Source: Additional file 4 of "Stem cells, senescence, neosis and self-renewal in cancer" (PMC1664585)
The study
A hypothesis and review article on senescence and cancer growth, illustrated with the authors' time-lapse films of cultured mammalian cells. They follow individual cells in cultures containing large, senescent-looking, multinucleate or polyploid cells, either after carcinogen or radiation exposure or after long culture.

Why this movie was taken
To follow one small cell, at the lower left of the frame, in such a culture. The caption does not give the cell line or treatment; other clips in the set show mouse C3H10T1/2 fibroblasts, human HTB11 neuroblastoma cells and p53-/- mouse embryo fibroblasts. The image is greyscale transmitted light, apparently phase contrast, with no fluorescent marker; the green strip at the right edge is not explained. Single panel, no printed clock or scale bar. Images were recorded every 10 min, so 341 frames would cover about 57 h if none were dropped.

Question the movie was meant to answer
What does the small cell at the lower left do over time, and how do its shape, size and number change, if at all?

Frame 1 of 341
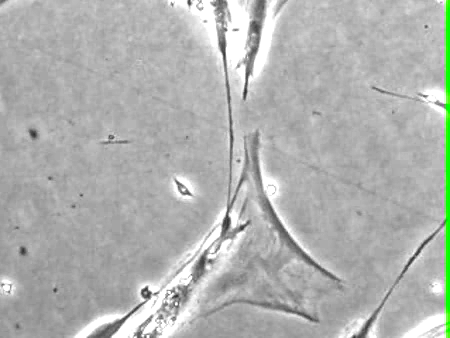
This sparse culture holds adherent mammalian cells that grip the dish through focal adhesions and set their shape by actomyosin tension pulling on those anchors. The largest cell shows this plainly: its thin, spread body is pulled into a triangle, with smooth concave edges arching between its anchored corners. Beside it lie elongated cells, one packed with granules and vacuoles, probably lysosomes and other vesicles that accumulate in stressed or senescent cells. Long thin processes link or extend from neighbours. In other work, senescent cells flatten and enlarge because they keep growing after leaving the cell cycle, and some become polyploid; no nucleus is clear enough here to judge ploidy.

The experiment follows a far smaller cell, asking whether it survives, grows, divides or dies. The clearest candidate is an isolated, pointed spindle to the left of the triangular cell, with two short tips and a strong phase halo, so it is thick for its footprint and barely spread. Its tapered ends suggest some attachment. Small round, refractile bodies nearer the lower left could instead be the intended cell, or debris. The spindle could be a viable small cell, perhaps budded from a giant one, or merely a cell fragment; one frame shows neither its origin nor its viability.

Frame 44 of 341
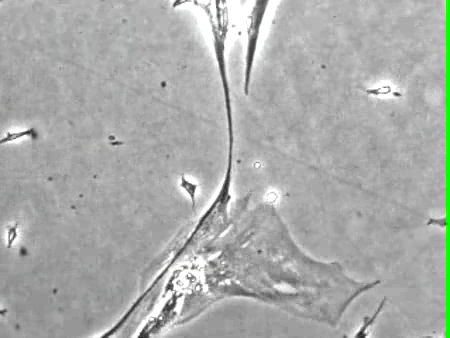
Over about 7 h, the large flat cell shifts its anchorage from one side to the other. Its upper arm detaches and withdraws first, leaving a thin retraction strand; later the opposite side advances into a broad, scalloped lamella. This fits actomyosin contraction where adhesions let go and actin-driven protrusion where new ones form. The granules stay beside this sheet and look increasingly continuous with it, so they may belong to the same giant cell rather than, as I suggested, a separate elongated one.

The small spindle hardly travels but repeatedly rounds up, lengthens and puts out pointed processes, so its cytoskeleton is active. It neither grows markedly nor divides. A motile fragment could do the same, so a nucleus is still unproven.

Farther left, the refractile body I thought might be debris appears to elongate and move upward as a small spindle, making it a strong candidate for the followed cell. Another slender cell enters from the left edge, so newcomers must not be counted as offspring.

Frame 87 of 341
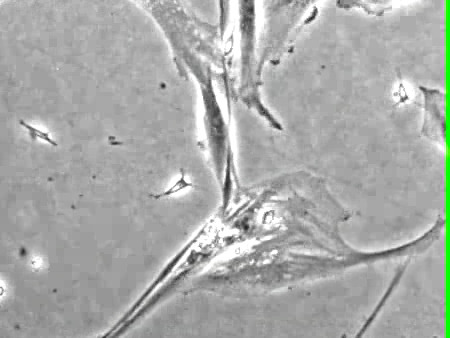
Over about 7 h the followed cell candidate, the small spindle nearest the lower left, keeps reshaping between pointed and star-like forms, then ends rounded and refractile. It has therefore withdrawn its processes and loosened its adhesions. That could be a pause in motility, mitotic rounding, detachment or early death; this frame cannot decide. A second round body at the left edge should not be counted as its daughter, because no division was seen. The central small cell stays put and keeps remodelling its processes, so that activity persists without growth.

The giant cell remains highly motile. Its granule cluster moves toward the sheet and stays with it, supporting shared ownership, while a dark elongated body beside it slips away. One side is drawn into a long, tense tail as the upper edge fans into a new lamella. A refractile body once at its margin now lies within its outline, either overlain or possibly engulfed. Above, a thick cell body advances along the formerly thin process, probably pulled forward by actomyosin.

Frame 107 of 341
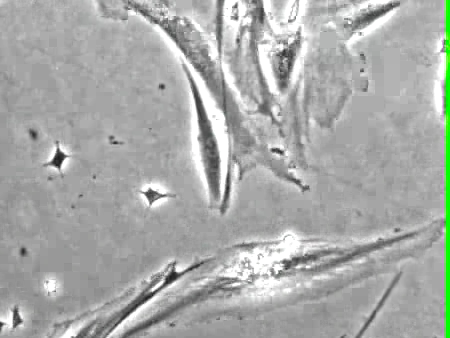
The giant cell gives up its upper anchorage over about 3.3 h. Its fan-shaped lamella shrinks back in steps, and the body is pulled into a long band between its two end attachments, probably by actomyosin tension once the upper adhesions released. Its granules gather near the middle, and a gap opens to the spindle cell above, which mostly holds its place. The refractile body returns to the giant cell's margin, which favours an overlying body over the engulfment I suggested.

The followed candidate at lower left briefly re-extends into a spindle, then rounds again without dividing. That reversal argues against my earlier reading of its rounding as mitosis or death. The round body from the left edge flattens into a dark, pointed cell; a second dark tip at the edge is of unknown origin, so not evidence of division. The other two small cells become four-pointed stars without clear growth, while broad cells advance downward from above.

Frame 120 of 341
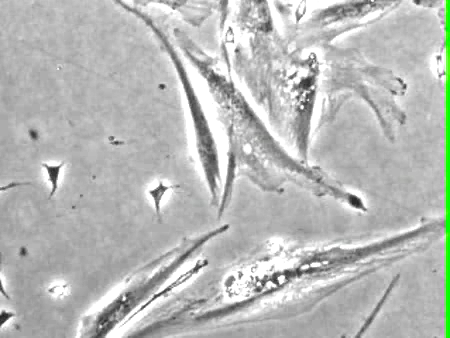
Over about 2.2 h, the broad upper cell migrates past the spindle cell by pairing protrusion with rear release. Its granular body slides down and away from its former upper attachment, while its forward arm extends and ends in a thick, dark tip. The concave edge between its two lower anchors then fills with a ruffled lamella, probably because actin assembly there outpaces the contractile pull. To its right, a thin sheet splits into ruffle-tipped lobes.

Below, an elongated cell advances along the giant cell's flank and a gap opens between them. Part of what I called the giant cell's left end therefore belonged to a separate cell. The giant cell's granules now look like distinct phase-bright vacuoles.

The followed candidate briefly becomes irregular and extends short projections, then is compact and refractile again, still one body. Poor adhesion or blebbing could explain this. The two star-shaped cells trade four points for three, mostly with one longer trailing process. Dark cells at the left edge remain of uncertain origin.

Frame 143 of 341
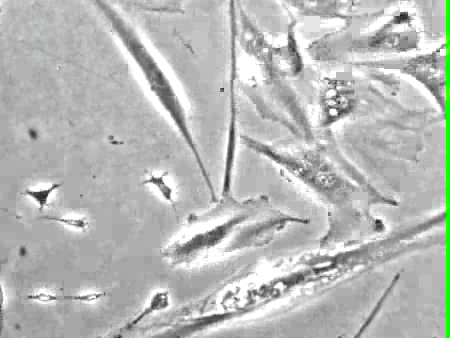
The followed cell at lower left now appears to divide. It re-extends into a tailed spindle, withdraws into a bright ball about 80 min before this frame, then lengthens into a bar; by now two similar small bodies lie end to end, joined by a fine thread. Rounding, elongation and separation within about 80 min fit mitosis followed by cytokinesis, with the thread probably the midbody bridge. That weakens my fragment, blebbing and poor-adhesion readings: this is probably a small nucleated cell still cycling. Chromosomes are not visible, so pinching of one body remains possible, and separation looks incomplete.

The spindle beside the upper small star came in from the left edge, so it is not clearly a daughter.

Among the large cells, the granular upper cell releases its trailing arm and moves down toward the giant cell. The elongated cell below loses its long rear attachment in the last 40 min and recoils into a compact, ruffled body, as stored actomyosin tension would predict. The slender, granular strip that lay along it recoils at the same time, within about 20 min, into a dark ball on a thin stalk beside the giant cell. It may be a separate thin cell or a piece left behind; it did not come from the followed cell.

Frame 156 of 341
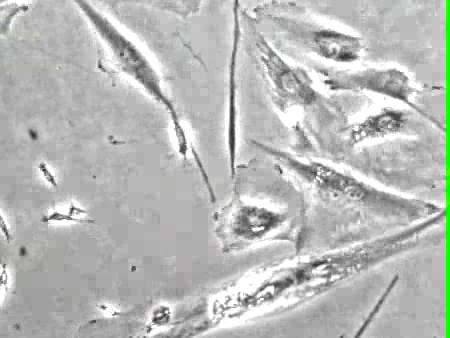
The followed small cell completes its division: one body has become two independently moving cells. The pair first draws together into a bar, as daughters still tethered by a cytoplasmic bridge might. Within about 40 min they are apart, and they then crawl in opposite directions, one to the left edge, the other toward the giant cell. Each keeps putting out pointed processes, so both have a working cytoskeleton. This strengthens the mitosis reading, although chromosomes remain unseen, and neither daughter has visibly grown.

Above them, the star-shaped cell probably divides as well. It withdraws its points, becomes a bright ball for about 20 min, and 30 min later two short bodies lie tip to tip where it was. The neighbouring spindle stays distinct while the star is a ball, so two bodies become three without an arrival from the edge. The other small star migrates to the spindle cell's tail and aligns along it, probably by contact guidance.

The stalked ball beside the giant cell keeps its place and rounds further into a vesicle-filled body, more like a shrinking, possibly dying cell or shed fragment than a motile one. The ruffled large cell abruptly pulls in its long left end, then respreads a thin skirt, consistent with adhesion release and renewed protrusion. The granular cell to the upper right now shows what looks like a single nucleus beside its vacuoles.

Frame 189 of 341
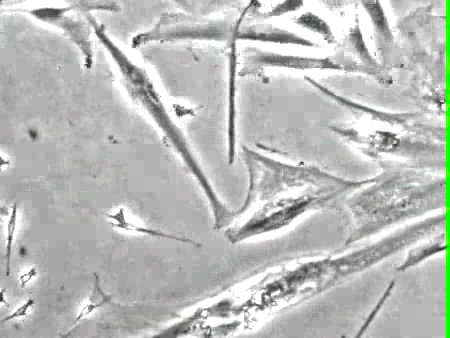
The small cells now spend about 5.5 h reshaping and migrating rather than dividing clearly. The daughter near the giant cell alternates between a compact body and a slender spindle lying along the edge of a flat sheet. That sheet raises a pale, pointed process just beyond the daughter's tip, so the cell looks three-armed only where the two overlap; its own body does not visibly enlarge. Its sister cannot be singled out among several small bodies at the left edge, where entry from outside could explain the higher count.

The three bodies from around the dividing star later stand apart. One crawls to the left edge, while two repeatedly meet and separate.

The upper spindle cell changes most among the large cells. A ruffle breaks out on its flank, then for roughly 3 h its length splits into a dark upper part, a flattened sheet and a thick, dark body alongside. Within about 40 min these realign into one long spindle whose foot reaches the triangular cell. Two overlapping cells or one cell thinning in the middle would both fit, so later events there may not concern one original cell. A small star and a smaller dark body emerge from its flank as it closes up; at least one is probably the cell that had aligned along its tail.

The ruffled large cell narrows and draws its skirt into a triangle with concave edges, probably as contractile tension builds between fewer anchors. The granular cell beside it releases its left arm and flattens.

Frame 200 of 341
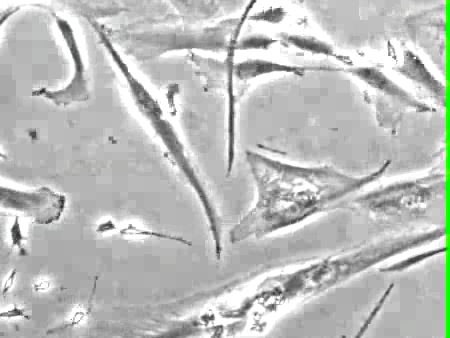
The followed daughter near the giant cell reshapes around the flat sheet's pointed process over about 1.8 h. It first gathers into a dark, compact body where the process branches, is triangular with its tips along the pale arms for some 20 to 30 min, then slims to a spindle beside the process. By now it is a small refractile oval at the base, while the process stays in place without it. The daughter therefore used its neighbour's edge as a track and had not grown into a larger spread form. Its rounding could be adhesion loss or preparation for mitosis; no second division is visible.

The meeting pair of small cells above overlaps as a single bar, then shows a dark body beside a bright, tailed one. Since two cells have been meeting and parting there, this is probably re-separation. A small oval body pressed against the upper spindle cell's flank also becomes visible beside the star there.

Among the large cells, the granular one withdraws its long arm, slowly at first, and leaves at the right edge. Slender cells above then send a thin lamella into the vacated space, probably because contact no longer restrains protrusion. The triangular cell loses its rightward continuity with that neighbour, leaving a free upturned arm, and its vacuoles become clearer. The spindle cell slides its narrowed foot past it, and a ruffle-tipped cell enters from the left.

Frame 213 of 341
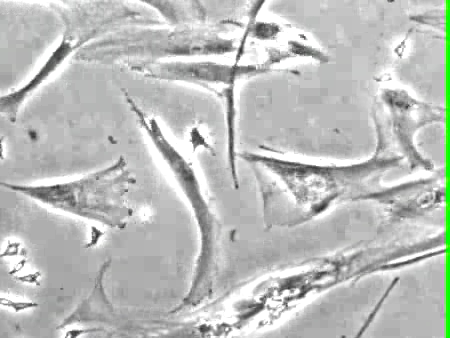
The small cells separate and scatter, and the followed lineage gains no clear new division over about 2.2 h. The daughter by the giant cell slips to the lower edge within about 20 min. The pointed process it had followed fills into a thin triangular web in its absence, so the web belongs to the giant cell or another flat neighbour.

Of the meeting pair, one stays pointed. The tailed one draws up and loses its tail, then becomes an unfocused bright spot in the last 10 min, so it has probably rounded and risen off the dish. Mitotic rounding, detachment or early death would all look like this. Beside the spindle cell, two small bodies overlap, part and separate into a star and a narrower cell that keeps to the flank. Both were already there, so this is migration rather than division.

The triangular cell loses its lower anchor abruptly, leaving a residue on the dish, then respreads a thin lamella there. The spindle cell frees its upper tail and broadens its foot along the giant cell, while the cell entering from the left becomes a fan with a narrow rear, consistent with polarised crawling.

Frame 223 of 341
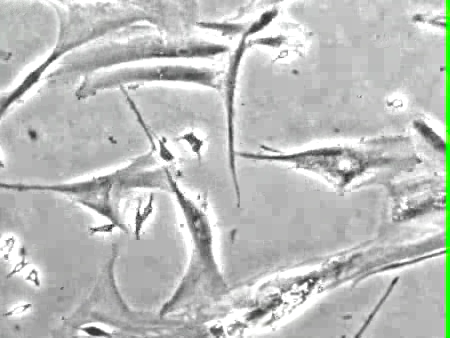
The tailed small cell that rounded up probably divides. It stays a bright, unfocused ball for about 20 min more, and 10 min later two slender bodies lie side by side in its place. It was alone on clear dish before rounding, and its former partner is still visible as a third body, so division explains the pair better than an unmasked neighbour; no chromosomes or furrow are seen. The followed daughter at the lower edge re-forms a short, dark spindle without dividing. Along the spindle cell's tail, the narrow small cell moves down and becomes distinct as the large body withdraws toward its foot, which spreads into a forked, concave base.

The fan-shaped cell first draws its ruffled front back, then pushes a lamella onto the spindle cell by about 70 min, so protrusion has resumed. The triangular cell loses its lower sheet, briefly respreads it, then contracts into a narrow body, while its right neighbour pulls in its arms toward the edge. The lower of the two upper elongated cells releases its right tip early and later builds a foot at its left end, consistent with reversed polarity.

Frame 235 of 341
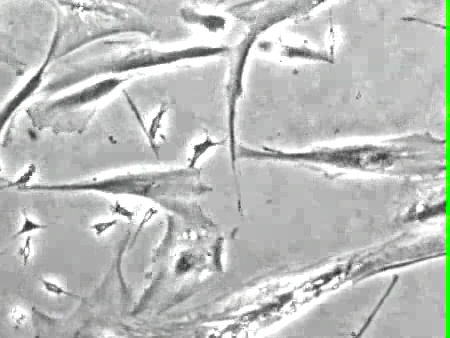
The spindle cell abandons its tense, elongated form: over the first 40 min its body slides toward the giant cell, then it flattens into a thin, broad sheet with bright vesicles. A dark, thick region shows within it, and for about 40 min there are two: the inner one becomes the cell's central mass, while the other lies along the free edge and is already thinning. The outer patch could be a folded margin or an overlying body, so neither can safely be called a nucleus. The straight upper tail stays in place, so this is either a severed retraction fibre or a separate thin cell. The fan-shaped cell withdraws its lower arm and pushes its lamella through the vacated space.

Beneath it, the newly formed small pair draws into one compact body, then separates into two after about 80 min. Delayed abscission would fit, but so would close overlap of two daughters.

The followed daughter slides out under the lower edge after 60 to 70 min, leaving only its halo in view; the spindle now at lower left comes from the scattering left-edge group and should not replace it. The lower upper cell confirms its polarity reversal by spreading a broad leftward lamella.

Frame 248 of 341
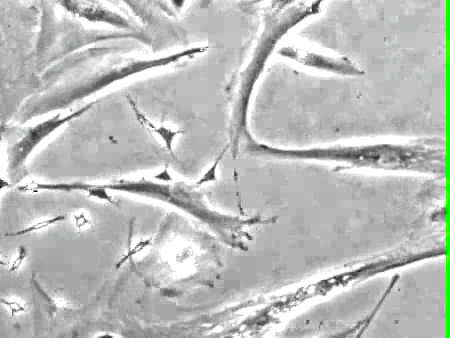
A small cell beside the fan-shaped cell now gives the clearest division since the followed one. It stretches, rounds into a bright ball by about 40 min, and 30 min later two compact, pointed cells lie there in a shallow arc, then sit apart. Rounding followed by two bodies from one isolated cell fits mitosis and cytokinesis, though no chromosomes are visible. It is not traceable to the followed daughter. A small dark body shows at the lower edge for about 100 min where that daughter left, so it probably remains just outside the field. The scattered cells at lower left mainly reshape.

The former spindle cell, newly flattened, reverses gradually. From early in the interval its centre thickens into a dark, haloed ridge, and in the last 10 min this becomes a bright, thick mass, while a thin sheet still surrounds it. Mitotic rounding, detachment or death would all fit. The straight process above it turns irregular and hollow-looking near the attached star-shaped cell, so it may be breaking down or being crawled along.

The fan-shaped cell becomes a long arm with a forked, ruffled front. The upper cell's leftward lamella collapses within about 1 h as its body travels toward the left edge and its rear trails, so polarity holds although the sheet did not.

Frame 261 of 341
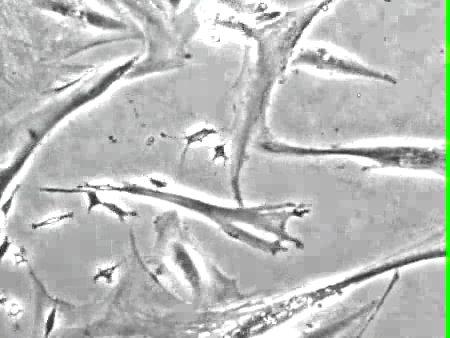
The former spindle cell survives its rounding and respreads. Its centre stays a bright, thick ball for about 90 min more, then becomes a dark, elongated body within about 10 min. A thin sheet persists around it throughout, so rounding was incomplete and the cell kept its hold on the dish, which argues against death or detachment. Only one body is apparent, so if this was mitosis, cytokinesis may have failed, one known route to polyploidy; transient contraction without mitosis is equally possible, as no chromosomes or nuclei are resolved.

The small cells regroup without a clear division. The straight process beside the star-shaped cell breaks into beaded remnants and no cell body emerges from it, which favours a severed retraction fibre over a separate thin cell. The star moves right, while one of the recent pair beside the fan-shaped cell climbs to meet it. Two others converge beneath that cell's rear arm. Both pairs could pass for new daughters, but they arose by migration.

The fan-shaped cell withdraws its tail and pushes forward two ruffled prongs with a concave web. The tall cell extends its foot along a beaded strand, while its right neighbour becomes separate. The upper left cell slides onward, shortening its rear. A granular, refractile mass enters from above, possibly a stressed or dying cell.

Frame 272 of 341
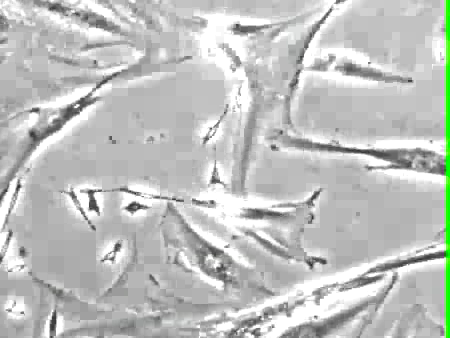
The former spindle cell completes its recovery over about 1.8 h. Its thick, dark body slides down toward the giant cell, then flattens into a tapered sheet whose upper tip meets the fan-shaped cell; vesicles reappear near its centre. It has regained adhesion and spread, and still only one body is seen. Failed mitosis and simple transient contraction both remain possible, as its nuclei are unresolved.

The small cells add no clear division. At lower left, one briefly rounds, then re-extends as a single body, while the converged pair separates and a spindle joins one of them. Up beside the tall cell, one small cell stretches and climbs along its edge while others follow, so a third body there probably migrated in.

The fan-shaped cell draws its mass forward, thins its rear to a strand and widens the web between its prongs. The granular mass above lengthens down the tall cell's flank, which weakens my dying-cell suggestion.

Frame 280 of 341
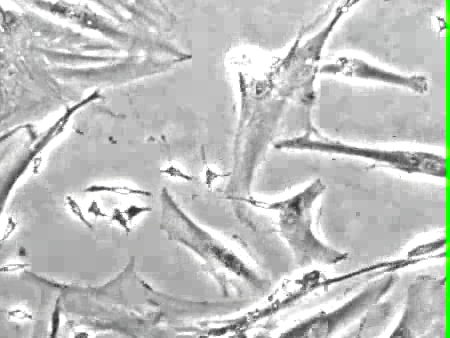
The fan-shaped cell gathers itself forward over about 1.3 h. Its web and two prongs fuse into one compact body with a deep concave edge between anchored corners, as expected when contractile tension replaces ruffling at the front. Its rear parts from the long strand early on, and the strand's left portion persists as a tapered spindle. I should therefore correct "rear strand": part of it was probably a separate slender cell.

The small cells cluster by migration, not division. The lower star climbs to join three others beneath that spindle. Beside the tall cell, two bodies already present touch, stay linked for a while, then part, so they are not evidence of new daughters.

The granular mass withdraws up the tall cell's flank and rounds beside it within about 30 min, which leaves its health uncertain again. The upper left cell frees its trailing tip, consistent with rear release. The former spindle cell loses its bright, vesicle-like centre and narrows to a dark, elongated body, still single.

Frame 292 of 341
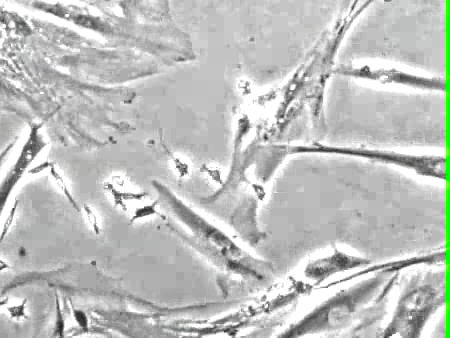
The fan-shaped cell gives up its upper anchors over about 2 h and recoils against the giant cell. It detaches on its left by about 60 min, leaving a narrow peak that then steps down until the cell is a low, compact body along its neighbour's flank. Sequential adhesion release under actomyosin tension fits this. The small piece left at the tall cell's foot shortens independently, so it too was probably a separate cell.

The former spindle cell transiently shows what looks like one oval nucleus. That favours simple contraction over failed cytokinesis leaving two nuclei, but says nothing about ploidy.

The small cells add no clear division. The pair beside the tall cell meets and parts again. Two of the left cluster drift away, still seemingly joined by a thread, while the others bunch together. A dark body appears at the lower edge; the followed daughter could have returned, but its identity is lost.

The upper left cell pulls in its tip, and a flat neighbour spreads a thin, ribbed lamella into the gap. The granular mass moves back down along the tall cell.

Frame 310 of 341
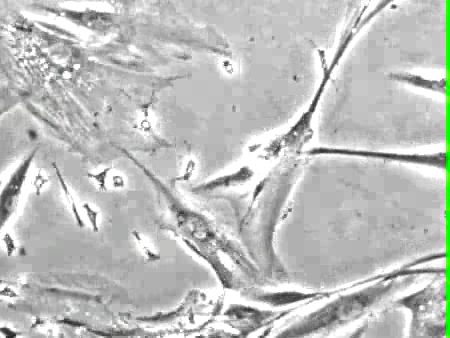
The tall cell extends its foot steadily over about 3 h until it reaches the cells by the giant cell. Its lower sheet becomes a smooth concave band, as expected when actin-driven protrusion gains a new anchor and tension straightens the free edge, while its upper body thins to a strand. The granular mass beside it draws out into a dark, pointed arm, which argues against my dying-cell suggestion. At least one small dark cell moves in the angle between that arm and the tall cell, so part of the dark outline may not be the granular cell's own.

The former spindle cell respreads, sending a long tip to the ribbed sheet of the upper left cell. Its nuclear region is visible repeatedly as one oval outline, but for about an hour in the middle it resolves into a larger and a smaller lobe that touch. A lobed nucleus, two nuclei in contact, or a nucleus beside a vacuole would fit, so this no longer argues firmly against failed cytokinesis. The compacted fan-shaped cell flattens and slides along the giant cell's flank.

The small cells disperse without a clear division: the left cluster opens into separate bodies, and one stretches into a spindle and lies along the former spindle cell's edge. Of the pair beside the tall cell, one migrates away and branches around a refractile centre. The followed daughter remains unidentifiable.

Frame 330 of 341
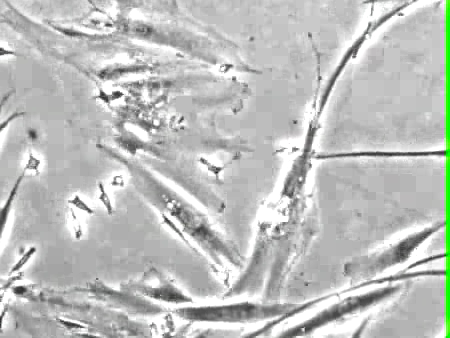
The upper left cell migrates toward the centre over about 3.3 h. Its vesicle cluster travels with it, the thin sheet advances ahead, and the left rear narrows to a tapered arm, so this is polarised crawling with rear release. The granular mass withdraws its pointed arm within about 20 min, becoming thick and refractile, and two small dark cells are left exposed beside it. One climbs and stretches between the strands above; the other follows the tall cell down. The granular mass then slides down the tall cell too, whose foot broadens into a forked sheet against the giant cell, probably by renewed protrusion around its new anchor.

The former spindle cell straightens between its end attachments and often shows one oval nuclear outline. That is compatible with transient contraction, but given the two lobes seen earlier it does not exclude a lobed or double nucleus. The small cell that settled along its flank slides down toward the base as a narrow dark strip.

The small cells still show no clear division. One below the left cluster rounds into a bright ball twice within about an hour and re-extends each time as one body, so rounding alone is not mitosis here; it then reaches the giant cell's edge and becomes indistinct. The long left spindle shortens into a cluster whose count stays at four, including one refractile body that barely moves and could be unhealthy or debris. A broad newcomer enters from the right.

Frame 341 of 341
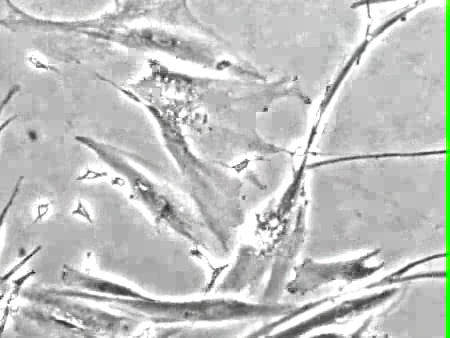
The small cell along the former spindle cell's flank completes its descent. Over about 1.8 h it leaves the flank and opens into a three-armed star at the base as the larger cell shortens its lower end. The larger cell's nuclear outline is no longer clear enough to count.

The upper left cell keeps crawling inward. Its thin sheet reaches toward the tall cell, a round concave edge forms between two anchored arms, and its left rear comes free in the last 20 min or so, consistent with tension followed by rear release. The broad newcomer pulls in its long right end just as late.

The left small-cell cluster scatters without dividing: one member moves down beside the giant cell and blurs into a halo, while the left star arrives from above.

Overall, the followed cell probably divided once into two motile daughters, with no obvious growth in either while traceable. Their later fate is unknown.

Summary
Two kinds of adherent cell share this dish. Large flat cells, some vacuole-rich, crawl by spreading lamellae and forming new anchors, while probable actomyosin tension bows their edges into concave arcs until adhesions release and the rear recoils. The giant cell lost its triangular spread by about 18 h, while a vacuole-rich body remained low in the field for much of the film. More large cells migrated in. One spindle cell, which may have included two overlapping cells at 27–30 h, flattened at about 38 h, rounded incompletely from about 41.2 to 42.7 h, then respread as a single body.

The small cells cycle faster between rounded, spindle and star forms. The followed candidate reshaped without dividing until about 22 h, then rounded, elongated and became two bodies by 23.7 h, which parted and crawled away by 25.8 h. Three other small cells probably divided, at about 25, 36 and 40 h; each became a bright ball for 20–30 min and then two bodies. Small cells became more numerous, through both division and migration. No sustained growth into a large flat cell was seen.

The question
The small cell at lower left survives, changes shape repeatedly and probably divides once, giving two small motile daughters. The movie answers this partly. Frame 143 is the key evidence: two similar bodies lie end to end, joined by a fine thread; by frame 156 they move independently. Rounding beforehand makes mitosis more likely than fragmentation, but no chromosomes are visible. Neither daughter grows obviously while traceable; one apparent enlargement was overlap with a neighbour's pointed process. One daughter is lost among left-edge cells by frame 189. The other leaves under the lower edge by about frame 230; a dark body at that spot in frames 239–249, and perhaps one that enters near there at frame 281, could be the same cell. Later small cells cannot be assigned to this lineage, and the starting cell's identity and origin are uncertain.

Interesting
1. The small cells stay small through four probable divisions (frames 142, 154, 216, 242). In another film of this set, small cells multiply into a crowded colony; here they stay scattered. They could be a stable small-cell state, progeny of giant cells as reported after irradiation (PMC8334289), or another cell type; their star shapes and motility would also fit macrophage-like cells. I am fairly sure of the persistence, not of the identity. Lineage barcodes, CD45 or F4/80 (if mouse) staining and DNA content would distinguish these.

2. The spindle cell's centre stayed round for about 100 min inside a persisting thin sheet, then respread undivided. This could be transient contraction, or mitotic exit without division. Its nuclear outline later looked mostly like one oval but briefly like two touching lobes (frames 302–308), so one, lobed or double nuclei all remain possible; confidence is low. H2B-GFP with a FUCCI cell-cycle reporter would decide.

3. Rounding did not always mean division. Four small cells balled up and became two, yet another balled up twice (frames 311–316) and re-extended as one, as the followed cell had done earlier. The behaviour is clear, its cause unknown: failed attempts at mitosis or simple loss of adhesion would both fit. A chromosome label, or blocking mitotic entry with a CDK1 inhibitor, would separate them.

